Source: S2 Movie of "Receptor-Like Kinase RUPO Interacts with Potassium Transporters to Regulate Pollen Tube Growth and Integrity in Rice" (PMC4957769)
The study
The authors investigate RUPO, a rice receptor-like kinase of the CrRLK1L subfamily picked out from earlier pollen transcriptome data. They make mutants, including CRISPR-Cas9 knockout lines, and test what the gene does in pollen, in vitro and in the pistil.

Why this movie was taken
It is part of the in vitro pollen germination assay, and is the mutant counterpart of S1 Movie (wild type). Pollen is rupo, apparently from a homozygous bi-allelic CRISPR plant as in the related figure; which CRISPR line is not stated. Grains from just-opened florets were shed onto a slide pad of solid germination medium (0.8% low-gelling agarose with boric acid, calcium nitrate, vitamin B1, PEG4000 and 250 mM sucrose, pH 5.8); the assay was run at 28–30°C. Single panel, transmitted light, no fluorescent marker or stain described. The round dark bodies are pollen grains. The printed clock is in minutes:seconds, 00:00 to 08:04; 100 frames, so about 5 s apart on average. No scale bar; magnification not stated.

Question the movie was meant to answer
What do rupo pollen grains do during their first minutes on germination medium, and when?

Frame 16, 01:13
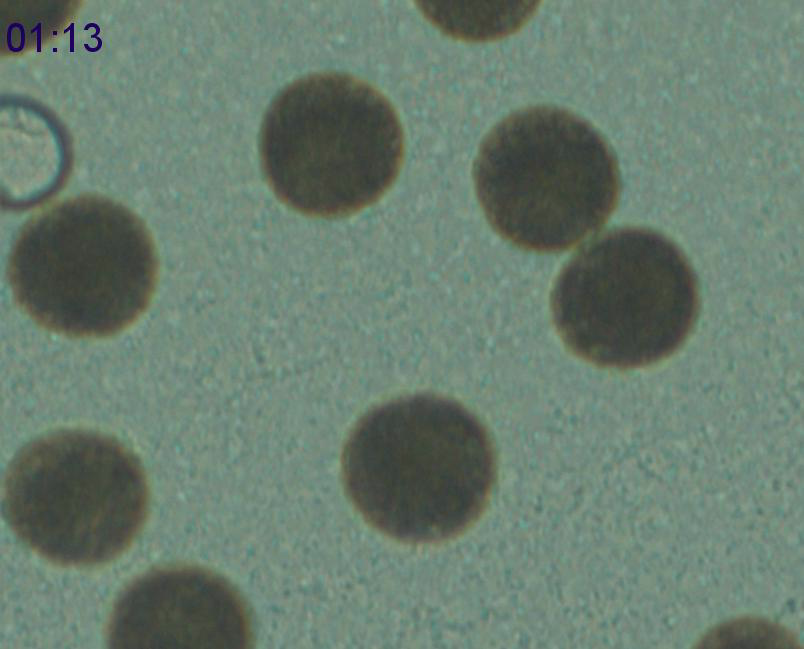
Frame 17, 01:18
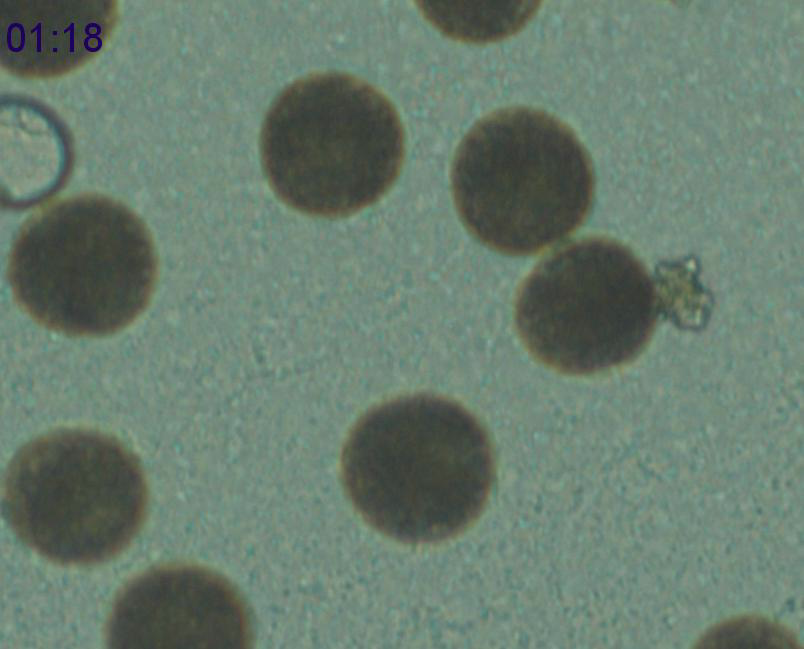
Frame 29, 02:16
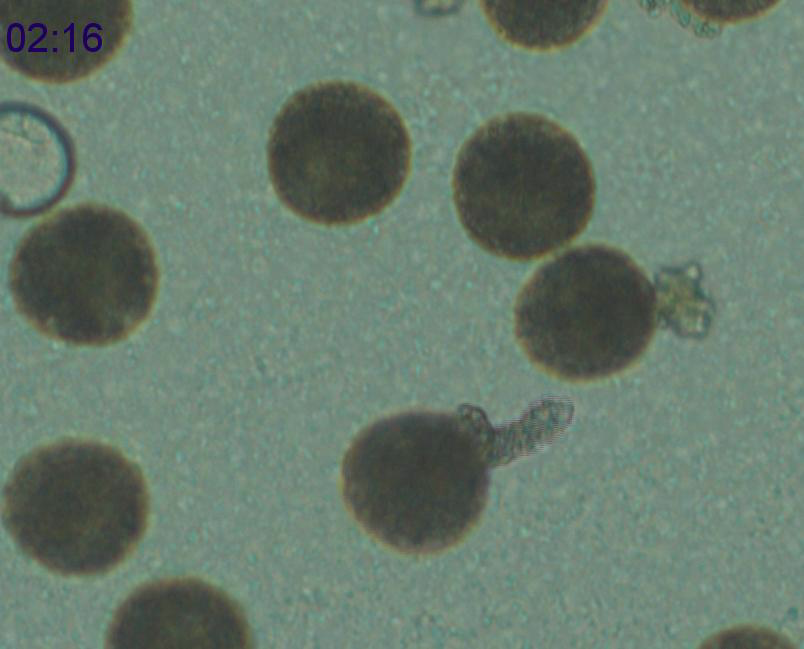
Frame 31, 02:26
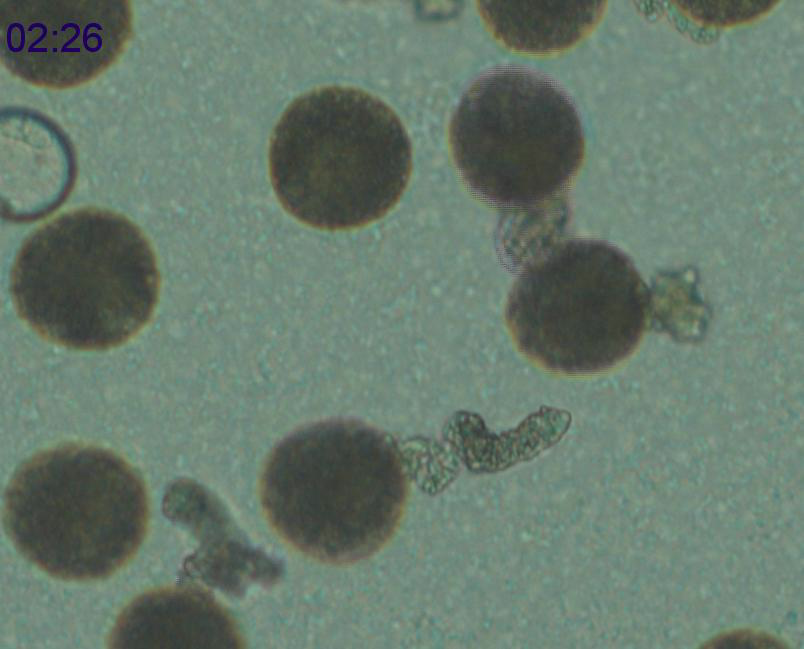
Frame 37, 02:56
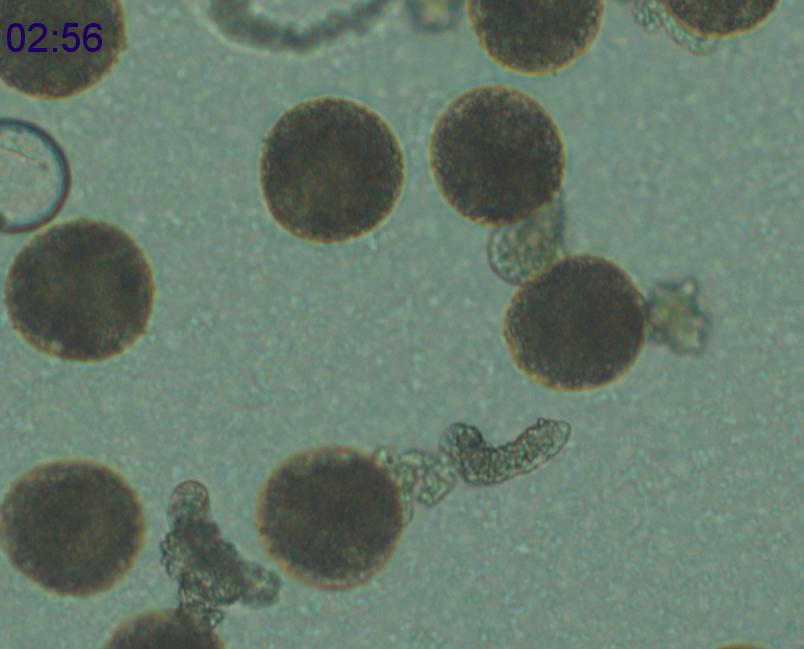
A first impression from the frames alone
Mutant grains breach before the time normal tubes appear, with no bulge first. Seen: three followed grains rupture by 02:21, each going from a smooth outline to expelled cytoplasm within one interval of about 5 s, with no bulge or stub in the preceding frame. My earlier comparison put the first wild-type tube at about 04:30. Inference: the failure may come at or before aperture opening, rather than from a tube that starts and then bursts. RUPO could restrain aperture opening, intine yielding or turgor before tip growth begins. A tube lasting under 5 s, or a different time since wetting in the two movies, could mimic this.

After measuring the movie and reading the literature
Mutant rice pollen bursts with no visible tube
In one movie of rice pollen lacking the RUPO receptor, four of six whole grains spilled their contents within a single five-second step with no tube seen, as the source paper already says; whether they burst earlier than normal tubes appear, or before the pore opens, cannot be judged from these movies.

What cannot be tested comes first. Neither movie has a known wetting time, a wall stain, a side view or sampling faster than five seconds. So the movies cannot show that RUPO-less pollen bursts before its pore opens, or truly earlier than normal pollen germinates.

What is seen is abrupt failure. Of six whole mutant grains, four spilled their contents between one frame and the next, at 01:18, 02:16, 02:21 and 03:59. No bulge was measurable on the exit side in the three of these four that could be tested; the fourth faced a touching neighbour. No standing tube is visible afterwards. A fifth grain contracted suddenly at about 04:58 with no spill in view, and the sixth did nothing by 08:04.

Normal pollen looks different. None of nine whole wild-type grains breached without a tube, and six showed tubes by 08:04. One later burst from the end of a standing tube. The outline fit that found no mutant bulge does find wild-type bulges, which mostly took 10-30 seconds or more to grow from about 4 to 7 pixels.

Several results count against a strong claim. The fit reaches 3-4 pixels by noise alone, and under-read one plain wild-type tube. The silent contraction suggests that an opaque grain can hide a breach, so it could hide a short stub. The upper left grain's spill lies outside its focal plane, so its exit may be under the rim. A width comparison of spilled masses and tubes failed.

The timing claim also weakens. The wild-type tube dated to 04:30 was already leaving the grain, out of focus, at about 03:30-03:50; refocusing made it obvious. Three of four breaches still come earlier on the printed clocks, but the clocks share no known zero.

The best reading is failure at, or within seconds of, emergence. The place (the pore) and the cause are inferred; the paper favours raised potassium and osmotic pressure, and its S16 Fig shows salt-dependent effects on the same assay. Its S5 Fig shows normal mature pores, but only for heterozygous plants.

The core is already published: Fig 2E shows the isolated grain bursting, and the legend says contents were released in seconds without visible tubes. Arabidopsis anx1 anx2 pollen is the nearest relative, but forms bulges. Left as new are a timing correction and one silent contraction, in a single field. Low interest.

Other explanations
1. A short walled stub forms under the grain or lives under 5 s, then bursts: about 40%; it overlaps the best explanation if the stub lives only seconds. For: the silent contraction shows a breach can be hidden; the first wild-type tube lay in a deeper plane than the rim; one wild-type grain's tube is seen only faintly and late. Against: spill at the rim with no tube seen in the right pair and isolated grains.
2. Earlier timing reflects only different times since wetting: about 50%, not testable. For: no wetting time found, and Fig 2D-E re-zeroes the clock. Against: first events differ by more than two minutes on the printed clocks.
3. Osmotic or handling shock unrelated to genotype: about 10%. For: wild-type pollen also bursts on this medium (about 30%, Fig S8), and 25 mM K+ cuts wild-type integrity to about 1% (text; S16 Fig). Against: 0 of 9 wild-type grains did so here, and bi-allelic integrity is near zero over 444 grains (Fig S8D).
4. Focus, drift or splice artefact: under 3%. Spilled material persists, and the lower-left grain is unchanged across the silent event.

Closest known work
Nearest, opened: PMC4957769 (the source) reports tubeless bursting in seconds for the same grains; left as new are only the refocus correction to wild-type timing and one silent contraction. Opened: PMC3841104 (Arabidopsis ANX1/ANX2, same receptor subfamily): anx1 anx2 pollen form bulges and burst; bulges never produced a growing tube and only 2 of 17 burst during imaging; lasting bulges were not seen here. Opened: PMC6158268 (PICALM5): states that anx1 anx2 tubes rupture shortly after germination, whereas picalm5 tubes burst after growing. Not opened, abstract only: PMC2879413 (maize K+ channel and tube burst). Searches found no later work on RUPO at the pore; OsMTD2 being the same gene is an unchecked lead from memory.

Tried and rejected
Widths of spilled masses against wild-type tubes: the automatic masks ran into box edges and over-filled, so the test failed and width is dropped as evidence. Brightness test unusable for the upper pair grain. Slow pre-burst swelling not claimed: the upper left grain rises from 70.2 to 72.2 px but focus changes too. The 04:30 wild-type onset rejected as a refocus effect. First run of the wild-type control gave no output, rerun with fewer frames.

